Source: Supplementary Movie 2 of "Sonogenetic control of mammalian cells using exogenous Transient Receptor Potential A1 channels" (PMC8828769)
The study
The authors express candidate membrane channel proteins in cultured mammalian cells, apply short pulses of 7 MHz ultrasound from a transducer under the coverslip, and use calcium imaging to test whether the cells react.

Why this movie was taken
It shows human embryonic kidney (HEK) cells transfected with the red fluorescent reporter dTomato only, with no candidate channel added. The cells stably express the calcium sensor GCaMP6f, whose signal rises when calcium inside the cell rises. Only the GCaMP6f signal is displayed, in false colour: blue is low, red is high; dTomato is not shown separately. Single panel, epifluorescence, 40x water-dipping objective; the methods give 16.6 frames per second for imaging. One 100 ms, 2.5 MPa pulse is delivered at t = 20 s. The clock at lower left runs from 00:00 to 01:11 (read as min:s), and a label at upper left reads "Pre-ultrasound" at the start and "Post-ultrasound" at the end. Scale bar 20 µm.

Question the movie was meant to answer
What, if anything, happens to the calcium signal of these cells around and after the ultrasound pulse?

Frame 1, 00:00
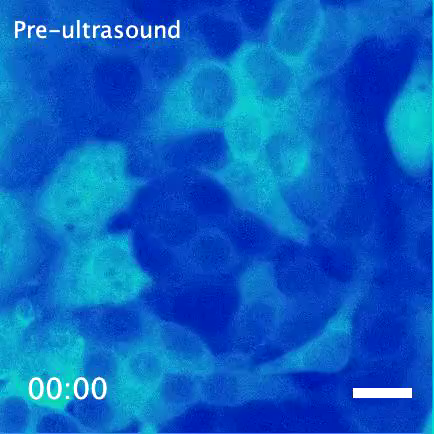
These HEK cells form a crowded, nearly continuous layer, and each is set up to report its own calcium through GCaMP6f, a circularly permuted GFP joined to calmodulin and a calmodulin-binding peptide. Resting cells generally hold cytosolic calcium near 100 nM, against millimolar levels outside, because pumps push it out of the cell and into the endoplasmic reticulum. Opening a calcium-permeable channel or releasing the stores would therefore raise the signal within a fraction of a second to seconds. The dTomato-only transfection adds no candidate channel, so the coming pulse tests what HEK membranes, with their native channels and stores, do by themselves.

Before ultrasound, the cells look to be at rest: all sit in the low to middle part of the scale and none is near its top. Neighbours differ markedly, some clearly brighter than others, probably mostly because they express different amounts of sensor or differ in thickness; one frame cannot separate that from differences in resting calcium. In several brighter cells the nucleus is a rounded, dimmer area within brighter cytoplasm, as expected for a sensor largely kept out of the nucleus. Cell outlines are smooth, with no widespread blebbing, so the layer appears healthy. Only change within each cell over time will reveal a response.

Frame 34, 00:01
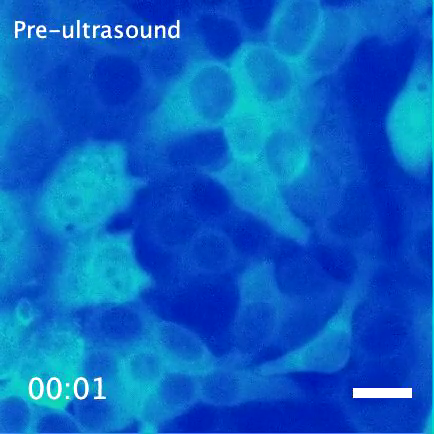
The HEK cells hold their calcium steady through this first stretch of baseline: no cell brightens or dims beyond frame-to-frame flicker, and no wave passes between neighbours. GCaMP6f reports a rise within roughly a tenth of a second, so a sizeable burst of calcium entry or store release should have shown. Leak into the cytosol and removal by the pumps are therefore probably in balance.

The bright cells stay bright and the dim ones dim, which argues against the brightest cells being caught in brief calcium transients. It fits lasting differences in sensor amount or cell thickness, although steady differences in resting calcium remain possible. One to two seconds is too short to exclude slow spontaneous oscillations, which in cultured cells can take tens of seconds, so this stretch gives only a thin record of what the cells do unprovoked.

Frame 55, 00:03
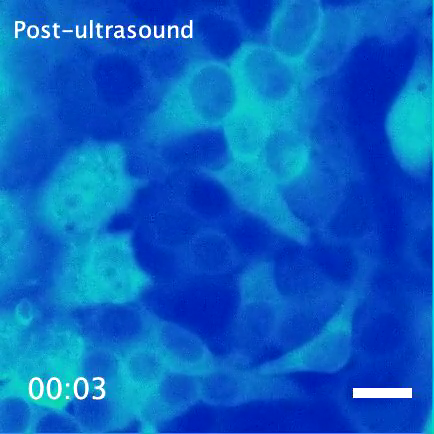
The ultrasound pulse very probably reaches the cells here, at about 2 s on the clock, and the attached HEK cells keep their places and show no clear calcium rise. As the label changes, a blurred fluorescent body about 14 µm across, probably a loose cell or fragment above the layer, leaves its place beside the bright cluster and appears some 50 µm away within about 0.3 s, then drifts on at 6–9 µm per second. Radiation force or fluid streaming would move a loose body this way.

A diffuse glow also appears at one edge of the field. It peaks within about 0.1 s, loses nearly half in the next 0.1 s and ignores cell borders, so it is probably more displaced fluorescent material. A calcium rise in an out-of-focus cell beyond the edge cannot be excluded. The layer brightens faintly for about a second, but dark gaps gain as much as bright cells, which points to stray light.

The protocol places the pulse at 20 s, so this clock probably starts about 18 s into the recording. In the companion movie of hsTRPA1 cells, loose material also jumps at an equally early label change, and cells begin to rise one to two seconds later. The cells here have had only about one second.

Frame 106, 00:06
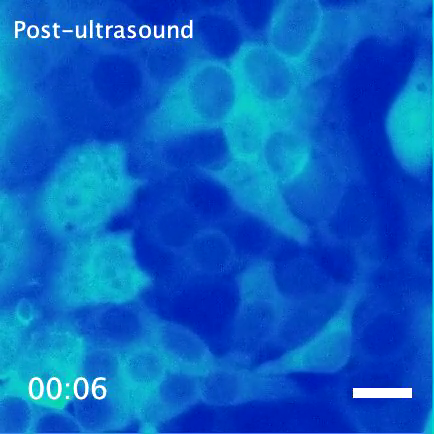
The HEK cells keep their own calcium flat through the seconds when a direct response would be expected, about one to four seconds after the probable pulse at 2 s. In the companion hsTRPA1 movie the first cells climb steeply in this same window, after loose material jumps at the label change. Here no cell does, so native channels probably let in too little calcium to show.

One apparent rise has another explanation. The spindle-shaped cell brightens by about a tenth near 6 s, but only as the blurred body displaced at the label change drifts across it, so its light adds to the cell's. The body keeps its size and brightness as it travels, as a loose cell or fragment would. A calcium wave would be expected to light up the cells it crossed and fade.

The glow at the field's edge keeps fading without spreading inward. Most fast IP3-driven store releases should also have begun by now, although a delayed one remains possible.

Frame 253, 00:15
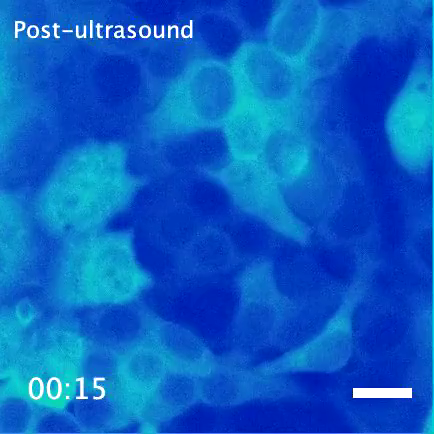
The HEK cells stay at resting calcium for nine more seconds, about 4 to 13 s after the probable pulse. No cell's GCaMP6f signal rises on its own, and no wave crosses the layer. The brighter cells sink together by about 2%, as slight bleaching or a focus change would produce, rather than each recovering from a calcium rise. In other work, HEK293T cells given ATP raised GCaMP6f about threefold above rest, with half-decay near 9 s (PMC5138832), so a store release on that scale would have stood out.

The displaced body drifts on over several cells and leaves the field at about 10 to 11 s. The spindle-shaped cell it had crossed returns to its earlier level, which confirms that the extra light was not its calcium. The glow at the field's edge fades further.

The attached cells keep their outlines without blebbing or swelling, although loose material was swept past them. This suggests that they held to the coverslip and kept intact membranes.

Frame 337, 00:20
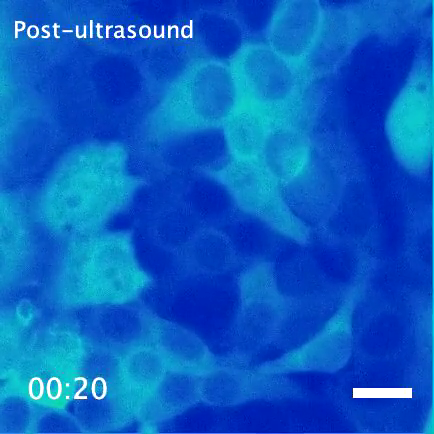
The HEK cells hold resting calcium to the 20 s mark, about 13 to 18 s after the probable pulse at the label change. No cell's GCaMP6f signal climbs by itself and no wave starts, which makes a delayed IP3-driven release less likely.

The layer brightens faintly from about 16 to 19 s and settles again. Dark gaps gain as much as bright cells, whereas a calcium rise would add most where there is most sensor, so stray light or out-of-focus fluorescence is the better explanation.

At 20 s itself nothing happens: no cell steps up, and no loose material is thrown aside as at the label change. The glow at the field's edge has almost gone. If the stated 20 s did refer to this clock, only a few tenths of a second would have passed, so the next seconds still serve as a check on the timing.

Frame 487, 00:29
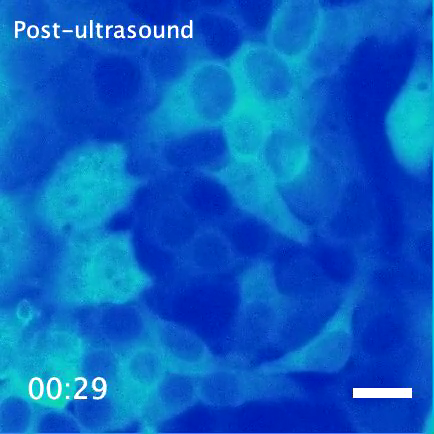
The HEK cells pass through the seconds after 20 s without a calcium response, now about 18 to 27 s after the probable pulse. No cell's GCaMP6f signal rises and falls back or climbs to a new level, and no wave spreads between neighbours. No loose body jumps and no part of the layer changes abruptly, which supports placing the pulse at the label change. The glow that appeared then has faded to its starting level.

Both possible timings therefore give the same answer so far. HEK293T cells do have native Piezo1 (PMC10741634), but any of it opened here, like other native channels, probably admitted too little calcium to register, and the endoplasmic reticulum probably released no large IP3-driven burst.

The cells keep their outlines and their sensor signal, which argues against membrane rupture: torn cells would be expected to flood with calcium or leak GCaMP6f.

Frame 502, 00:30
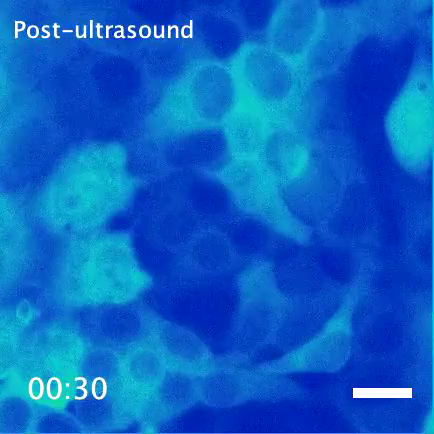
The HEK cells stay at resting calcium for another second, about 28 s after the probable pulse at the label change. No wave starts between neighbours and no single cell breaks away from the rest. The layer does brighten faintly, but dark gaps and dim cells gain as much as the brightest cells. A calcium rise would add most where there is most sensor, so stray light or out-of-focus fluorescence explains this better than simultaneous release in every cell. Some graininess at the end is compression.

One more second adds little. In other work IP3-driven store release in HEK cells usually begins within seconds of receptor activation, so a strong release set off by the pulse should have shown well before now. A very small change remains possible.

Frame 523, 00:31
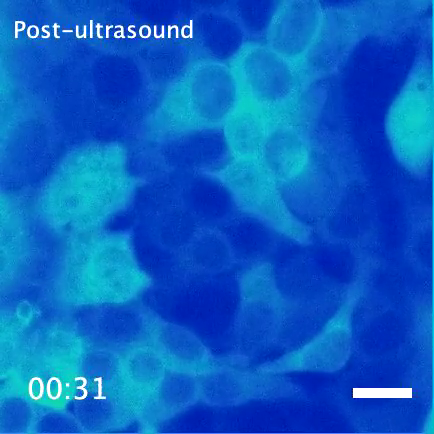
The HEK cells remain at resting calcium for another second, about 29 s after the probable pulse. The faint, even brightening of the layer fades again, in dark gaps and bright cells alike, so it leaves no sign of calcium being cleared from particular cells. Nuclear outlines sharpen as the graininess clears, but the cytoplasm around them does not brighten with them.

One slow route is worth following: if the pulse had partly emptied the endoplasmic reticulum, STIM1 would be expected to gather beneath the plasma membrane and open Orai channels there, and in other work this store-operated entry builds over tens of seconds. Nearly half a minute has passed without an upward creep confined to cells, which already makes a strong entry unlikely. The remaining recording can test a slower one.

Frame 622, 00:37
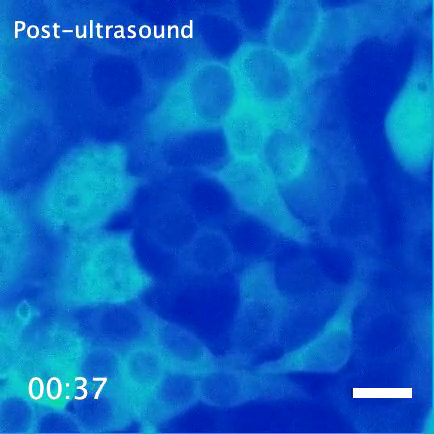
The HEK cells hold resting calcium for six more seconds, to about 35 s after the probable pulse at the label change. No cell's GCaMP6f signal pulses or breaks away from its neighbours, and bright cells keep their contrast with the dark gaps to within a few percent. Some nuclear outlines look slightly crisper, but the surrounding cytoplasm does not brighten with them.

This stretch is a better test of the slow store-operated route than the last one. If the pulse had substantially emptied the endoplasmic reticulum, Orai entry should by now be lifting the cytosolic signal, and no such lift is visible. Store emptying therefore becomes less likely, although a weak entry matched by the plasma-membrane pumps could stay hidden, as could a small rise offset by bleaching of the sensor. The cells also show no repeated calcium spikes, so the pulse has not visibly pushed them into the oscillations that weak IP3 signalling can produce in HEK cells.

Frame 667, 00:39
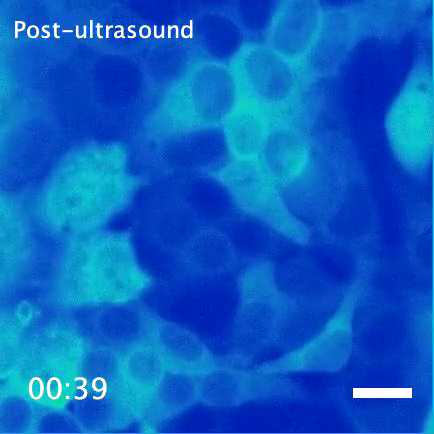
The HEK cells stay at resting calcium for two more seconds, to about 37 s after the probable pulse. No cell's GCaMP6f signal climbs, spikes or sinks beyond flicker, and no wave starts between neighbours. So short a stretch only slightly strengthens the case against a delayed release or a slow store-operated entry.

The cells also show no delayed injury. Where the nucleus was dimmer than the cytoplasm it still is, and the small dark spots in the brightest cells, probably vacuoles or other organelles that exclude the sensor, keep their size and place. In other work, GCaMP filling the nucleus often accompanies poor cell health, and sustained calcium overload makes cells round up or bleb; neither is visible here. The flat signal therefore probably comes from intact cells whose native channels and stores did not respond detectably, rather than from cells that had lost their sensor or their calcium gradient.

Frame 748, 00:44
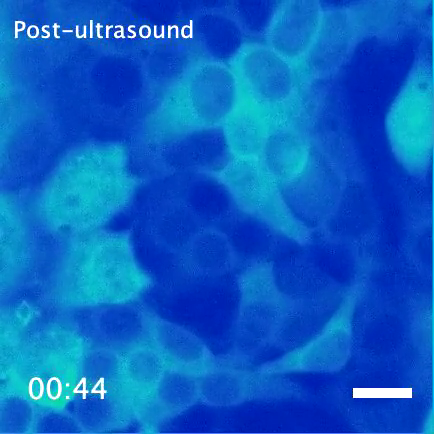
The HEK cells remain at resting calcium for five more seconds, to about 42 s after the probable pulse at the label change. No cell's GCaMP6f signal climbs, spikes or sinks beyond flicker, and bright and dim neighbours keep their levels. The record before the label change lasts only about 2 s, so it cannot show how often these cells would fire by themselves. The long quiet since then makes any such activity rare in this field, and slow store-operated entry becomes a little less likely again.

No cell has yet shown a calcium rise in this movie, so it does not itself demonstrate that the sensor can respond. The companion movie of hsTRPA1-expressing cells does: several cells climb to the top of the same kind of scale. That makes a failure of GCaMP6f in these cells unlikely, although they are a different field. The dTomato-positive cells are not marked, but since no cell responds, transfected and untransfected cells alike appear insensitive to this pulse.

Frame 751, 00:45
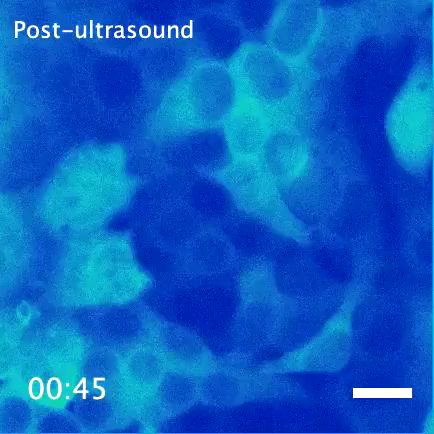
The HEK cells stay at resting calcium for another moment, about 43 s after the probable pulse. No cell's GCaMP6f signal climbs or falls as a whole, and no wave starts. Nuclear outlines soften as grain appears across bright and dim cells alike, which fits video compression rather than sensor entering the nuclei or many small calcium releases.

One cell in the bright central cluster has a brighter crescent along one side, and it keeps its place, only slightly blurred by the grain. A local puff of calcium from the endoplasmic reticulum would normally fade or spread within about a second, so the crescent is probably a thicker pocket of sensor-filled cytoplasm, or overlap with a neighbour, rather than local calcium entry. Such a short interval otherwise leaves the negative result unchanged.

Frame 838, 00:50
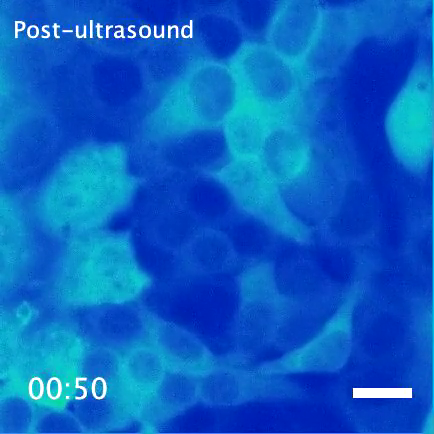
The HEK cells stay at resting calcium for five more seconds, to about 48 s after the probable pulse. No cell's GCaMP6f signal climbs, spikes or sinks, and no wave starts between neighbours. Nuclei regain their crisp, dim outlines as the grain clears, which supports compression, rather than sensor entering the nuclei, as the cause of the earlier softening. The bright crescent in the central cluster also persists, far longer than a calcium puff would, so it is probably a fixed pocket of sensor-rich cytoplasm or an overlap.

By now store-operated entry through Orai would probably have lifted the signal if the pulse had substantially emptied the stores. A slow rise hidden by bleaching also looks less likely, because it would have to match the sensor's loss in bright and dim cells alike. A weak entry cleared by the pumps, or a change of only a few percent, remains possible.

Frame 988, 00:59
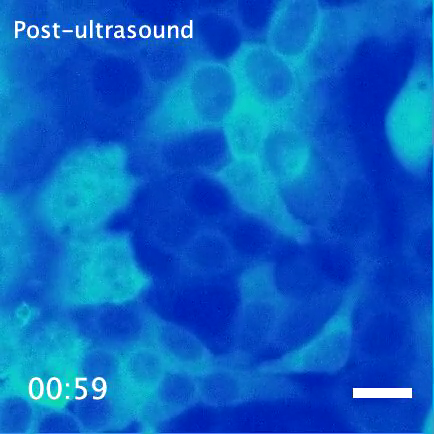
The HEK cells stay at resting calcium for nine more seconds, to about 57 s after the probable pulse. No cell's GCaMP6f signal spikes or breaks away from its neighbours. A slight brightening near 57 to 59 s on the clock reaches dark gaps as well as cells, so it is not a late calcium rise. Slow store-operated entry and late oscillations become less likely again.

The quiet layer also argues against an indirect response through signals between cells. In other work, stressed or damaged cells release ATP, and HEK293 cells carry native Gq-coupled P2Y1 receptors that mobilise calcium (PMC12222587), often producing a wave outward from the source. No such wave has appeared here, so the pulse probably did not make any cell in view release enough ATP to excite its neighbours. A weak release, diluted in the bath or broken down by enzymes on the cell surface, would go unseen.

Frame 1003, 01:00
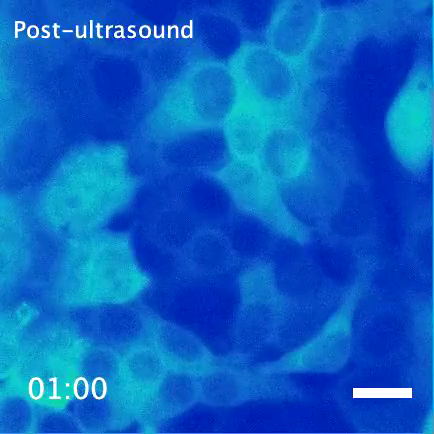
The HEK cells stay at resting calcium for one more second, to about 58 s after the probable pulse. No cell's GCaMP6f signal climbs, spikes or sinks as a whole, and no wave starts between neighbours, so native channels and stores still show no detectable late response.

The small dark spots in the brightest cells, probably vacuoles or other sensor-excluding organelles, blur near the end while the cytoplasm around them keeps its level. Fine detail softens in bright and dim cells together, as in the earlier grainy spell, so this is probably video compression rather than organelles swelling, moving or filling with sensor. Nuclei in the bright upper cluster remain dimmer than their cytoplasm, which again gives no sign of injury. So short an interval barely strengthens the negative result, and a change too small for this display remains possible.

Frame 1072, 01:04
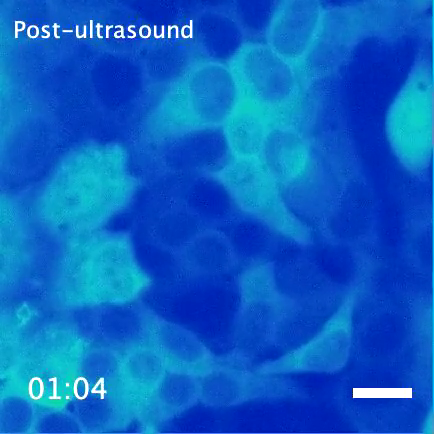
The HEK cells stay at resting calcium for four more seconds, to about 62 s after the probable pulse. No cell's GCaMP6f signal climbs, spikes or sinks beyond flicker, and no wave starts between neighbours. The small dark spots in the brightest cells and the nuclear rims sharpen again without the cytoplasm changing level, which supports compression as the cause of the last softening and gives no sign of swelling organelles.

The remaining uncertainty lies mostly in how small a rise the sensor can show. In other work, GCaMP6f binds calcium cooperatively and is half-maximally bright at about 220 nM at 20 °C and 88 nM at 37 °C (PMC5138832). Resting calcium therefore sits on or near the steep part of its curve, where I would expect a rise of a few tens of nanomolar to brighten it by tens of percent. The main cells have kept their contrast to within about 4%, so only a smaller or very local trickle, cleared by the pumps, could have passed unseen.

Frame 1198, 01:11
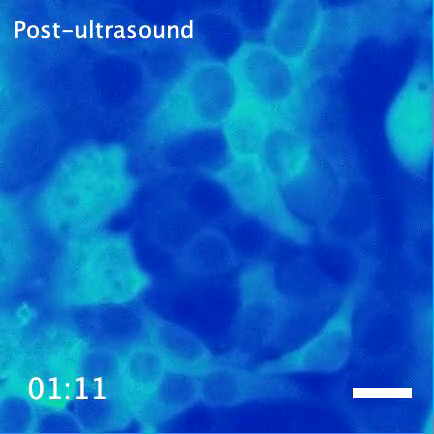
The HEK cells finish the recording at resting calcium, about 69 s after the probable pulse at the label change. Over these last seven seconds no cell's GCaMP6f signal climbs, spikes or sinks beyond flicker, no wave starts, and nuclei and small dark spots stay as they were. A small ring-like structure among the cells at one edge narrows further, to about 2 µm from about 4 µm at the start. It could be a bleb, vacuole or loose vesicle, and its slow shrinkage is not tied to the pulse.

Across the whole movie, then, the attached cells show no fast entry, delayed store release, slow store-operated entry or sign of membrane damage, even though loose material was thrown about 50 µm at the label change. Something therefore moved the fluid or pushed on the sample, most simply the pulse, and native channels and stores did not answer detectably. A pulse-locked rise in cells given a candidate channel can be credited more safely to that channel, as reported for human TRPA1 (PMC10766825).

Two limits remain. Displacement does not tell how much pressure each cell felt, and a single field cannot exclude rare or very small responses.

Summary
HEK cells hold cytosolic calcium low by pumping it outward and into the endoplasmic reticulum, so a large channel opening or store release should brighten GCaMP6f within a fraction of a second to seconds. These cells carried dTomato without a candidate channel, leaving only their native channels and stores to react.

The pulse very probably arrives at about 2 s on the clock, with the label change. At that moment a blurred fluorescent body, probably a loose cell or fragment, is thrown about 50 µm in roughly 0.3 s and then drifts away, leaving the field at about 10–11 s. A diffuse glow also appears at one edge and fades by about 24 s. The attached cells stay in place. They keep their calcium at baseline from 00:00 to 01:11, the main bright cells holding their contrast with the dark gaps to within about 4%. No wave passes between them.

I therefore saw no rapid entry, IP3-type release, store-operated rise or ATP-driven wave. Cells kept their sensor and showed no rounding or widespread blebbing, arguing against gross membrane damage. Probably native channels and stores passed too little calcium to overcome the pumps. One spindle-shaped cell seems to brighten near 6 s only because the drifting body crosses it. Faint brightenings of the whole layer at about 2, 16–19 and 29–31 s add as much to dark gaps as to bright cells, so they are not calcium.

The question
I saw no calcium response to the pulse in any focused cell, immediate or delayed. The main evidence is 00:01 compared with 00:03 to 00:15, supported by the flat signal through 00:20, 00:29 and on to 01:11. The movie answers clearly for large responses and fairly well for moderate ones.

The protocol gives 20 s, but nothing moves or brightens abruptly at 20 s on this clock, so the clock probably starts about 18 s into the recording. In the companion hsTRPA1 movie, loose material also jumps at an early label change (about 2 s), and cells begin to rise one to two seconds later. In the companion neuron movies the label changes near 20 s. The hsTRPA1 cells also show that GCaMP6f can report a large response in HEK cells. The true baseline here is therefore only about 2 s long. The displacement marks a mechanical disturbance, not the pressure at each cell. The edge glow could hide a response in an out-of-focus cell, dTomato-positive cells are unmarked, and one field cannot rule out rare responders.

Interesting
1. Loose material moves while attached cells stay still and quiet. Acoustic streaming or radiation force is likely (moderate to high confidence), so the cells were probably exposed to some flow as well as pressure. Tracer beads imaged around the pulse, with and without ultrasound, would separate the two, and would show whether hsTRPA1 cells respond to flow alone.

2. A small ring-like structure near the cells at one edge shrinks gradually, from about 4 to 2 µm across and about 6 to 4 µm long, and becomes more angular. It could be a ruffle, bleb, vacuole or loose vesicle; confidence is low because focus also drifts on that side. Most of the shrinkage comes after about 30 s, with no step at the pulse. A membrane dye and confocal stacks, with and without ultrasound, would test this.

3. Brightness and nuclear contrast differ persistently between cells despite stable GCaMP6f expression. The upper cluster has clearly dim nuclei, whereas two bright cells at the left show little nuclear contrast. Unequal sensor expression, cell thickness or cytoplasm overlying the nucleus is likely (moderate confidence), but resting calcium or nuclear sensor could differ. A nuclear dye with confocal imaging, and calibration with ionomycin and EGTA, would separate these.

